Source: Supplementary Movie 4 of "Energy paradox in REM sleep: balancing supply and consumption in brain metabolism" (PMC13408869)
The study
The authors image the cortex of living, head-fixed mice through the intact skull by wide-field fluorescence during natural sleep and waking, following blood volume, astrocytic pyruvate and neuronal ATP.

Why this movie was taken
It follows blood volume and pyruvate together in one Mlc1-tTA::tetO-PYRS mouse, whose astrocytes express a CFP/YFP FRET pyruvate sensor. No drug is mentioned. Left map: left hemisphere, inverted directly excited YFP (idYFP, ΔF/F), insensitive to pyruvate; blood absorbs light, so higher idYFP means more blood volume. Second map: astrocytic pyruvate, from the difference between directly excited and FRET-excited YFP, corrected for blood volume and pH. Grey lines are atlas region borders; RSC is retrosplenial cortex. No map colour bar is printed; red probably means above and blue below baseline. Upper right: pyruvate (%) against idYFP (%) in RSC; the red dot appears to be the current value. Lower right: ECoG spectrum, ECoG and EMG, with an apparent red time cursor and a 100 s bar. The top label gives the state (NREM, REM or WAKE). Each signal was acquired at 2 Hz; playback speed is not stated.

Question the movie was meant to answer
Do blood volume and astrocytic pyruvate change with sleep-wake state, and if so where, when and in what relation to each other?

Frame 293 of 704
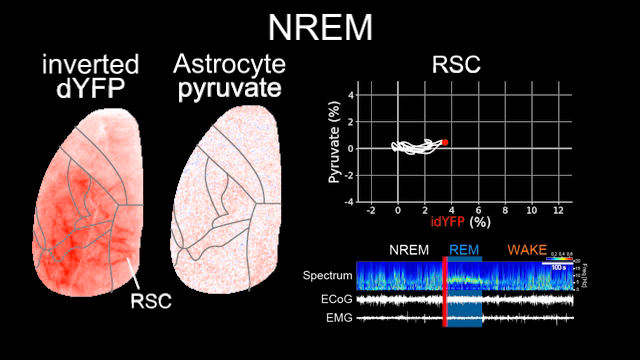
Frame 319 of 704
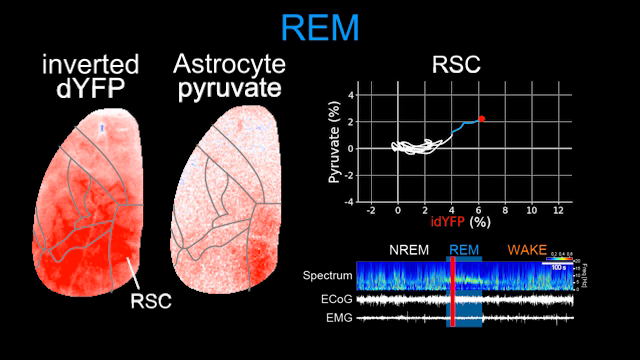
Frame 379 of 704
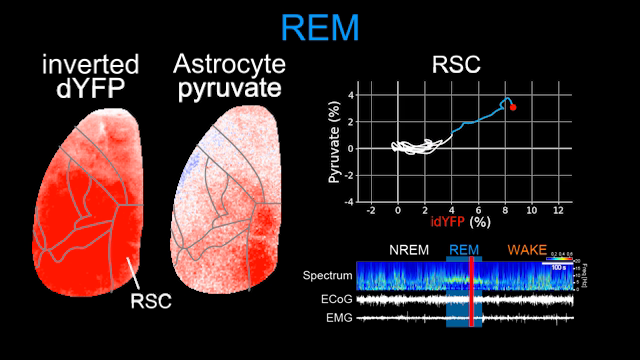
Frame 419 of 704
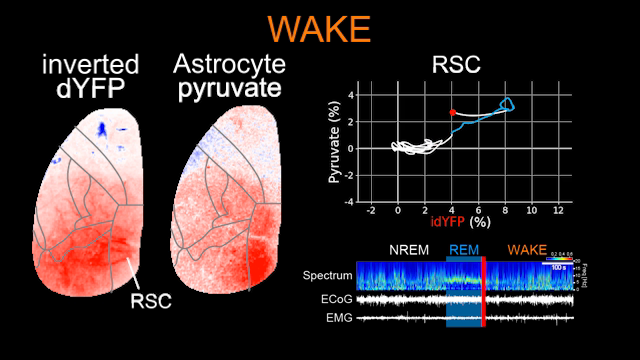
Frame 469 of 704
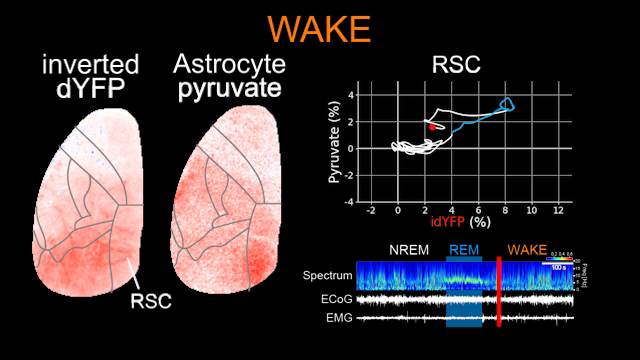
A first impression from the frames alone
Astrocytic pyruvate accumulates in RSC in REM although most of sensory and posterior cortex gains blood. Seen: idYFP rises across nearly all sensory and posterior cortex, while strong pyruvate is confined mainly to RSC (about 3 to 3.8%) and lateral sensory cortex shows much less. A uniform blood-correction error should follow the blood map, and this pattern does not. Established: in humans, posterior medial default-mode cortex has unusually high aerobic glycolysis at rest. Inference: in RSC, glycolysis may outrun oxidation during REM despite ample blood, so that pyruvate follows local neuronal activity or metabolic type rather than supply. Slower oxidation, lactate uptake, regional differences in sensor expression, or a depth- or pH-dependent residual could look similar.

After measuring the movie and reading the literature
Pyruvate signal peaks in retrosplenial cortex during REM
In one filmed REM episode the astrocytic pyruvate signal rose most in the mouse retrosplenial cortex, more than in side regions gaining similar amounts of blood, a result the source paper already plots and states for three mice.

What is missing comes first. No pyruvate-insensitive sensor was imaged in REM, and nothing here measures oxygen, lactate or flux. The glycolysis explanation is therefore untested, and the movie holds one REM episode from one mouse.

Within that episode the pattern is clear. RSC had the highest pyruvate signal of eight regions in 55 of 55 REM frames, against 29 of 150 NREM frames. In late REM it reached 2.95%, with 1.6-1.7% in V1, posterior parietal and lower-limb cortex and 0.6-0.9% in barrel and upper-limb cortex. It is a gradient with a medial peak, not a signal confined to RSC. Outside RSC the signal follows blood across pixels (r about 0.6-0.75), so the reader's contrast of activity against supply is too broad.

The late-REM blood map is heavily clipped and cannot show equal blood by itself. Earlier in REM, all 1302 blood-matched RSC pixels lay above the non-RSC median and 1086 above the 95th percentile, compared with 229 of 1719 above the 95th in an NREM surge. The paper's unclipped trajectories agree: RSC and upper-limb cortex both near 8.5% idYFP, with about 3% and 1% pyruvate.

Some measurements speak against a clean reading. On waking, barrel and upper-limb pyruvate rose as blood fell from about 7 to 2%; over-correction in REM could do this and would exaggerate the contrast. Non-REM surges reach only 3-5% blood, and one in later waking keeps a weak RSC excess (486 of 1719 above the 95th percentile). In REM the FRET-excited channel falls too far in both sensors, with RSC the group extreme in both. The authors' opposite-sign vasodilator test is shown for the ATP sensor only; the pyruvate sensor deviates the same way in both conditions.

Other evidence favours a real signal. RSC pyruvate stayed at 2.64% when its blood dropped to 4%, blood rises before REM without pyruvate in 13 episodes from 3 mice, and the ATP movie's fall is not RSC-confined. I put a real regional rise in net pyruvate at about 60% and faster glycolysis as its main cause at about 24%. RSC activity in mouse REM and human default-mode glycolysis are only suggestive.

The result is not new. The paper states the RSC excess relative to idYFP and the smaller barrel change despite sustained blood, plots regions and episodes, and proposes a glycolytic shift. It scores low.

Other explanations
1. Residual optical or pH error, about 30%. For: scaling is fitted on small NREM swings; fYFP falls in excess in REM in both sensors, and RSC is the group extreme in both; SSb and SSu pyruvate rises as blood leaves. The authors' opposite-sign vasodilator test is shown for ATeam only, while in PYRS SNP and REM deviate the same way. Against: blood-matched regions differ, RSC excess persists after blood falls, and pre-REM blood rises without pyruvate over 13 episodes in 3 mice. In Movie 5 late REM ATP falls about as much in SSb/SSu (-4.0/-4.3) as RSC (-4.2); its map correlates only moderately with the pyruvate map (r=0.47; 0.40 without RSC; different mice).
2. Slower oxidation, reduced lactate export or glycogen breakdown: about 36% overall, inside the genuine 60%. Concentration alone cannot separate them.
3. Regional sensor gain, expression or occupancy: about 8% as sole cause. Not measured.
4. Blood supply alone for the RSC excess, or display clipping: about 2% together. Blood matching before clipping and unclipped Fig. 8g speak against both. Supply may still explain the gradient outside RSC.

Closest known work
Nearest: PMC13408869, the source itself (opened). Same regional result in 3 mice and a general glycolytic-shift idea. Left over: the default-mode aerobic-glycolysis comparison, which I did not meet in the passages read and which is untested.
PMC9653484 (opened): mouse calcium, RSC and visual cortex more active in REM, motor suppressed; no metabolites.
PMC9705305 (opened): rat ultrasound, strong REM blood-volume rise in retrosplenial cortex; no metabolites.
PMC6775584 (opened): human default-mode cortex has a low oxygen-glucose index; rest, not REM.
PMC8219679, PMC7758068 (abstracts only, not opened): hippocampus-RSC coupling in rat REM; REM blood volume in mice.

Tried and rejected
Display clipping: rejected as cause with pre-clipping pixels and unclipped Fig. 8g.
Blood contamination scaling with idYFP: rejected for the RSC excess at matched blood up to 7%; not tested at 7-8% outside REM.
Shared fYFP error: pyruvate map against inverted ATP map r=0.47; inconclusive (different mice, clipped ATP map).
Over-correction of lateral cortex: not rejected; SSb and SSu rise as blood falls.
Movies 1-3 not opened: they show dYFP only, per their legends. One default-mode search was unhelpful; a reworded one found PMC6775584.

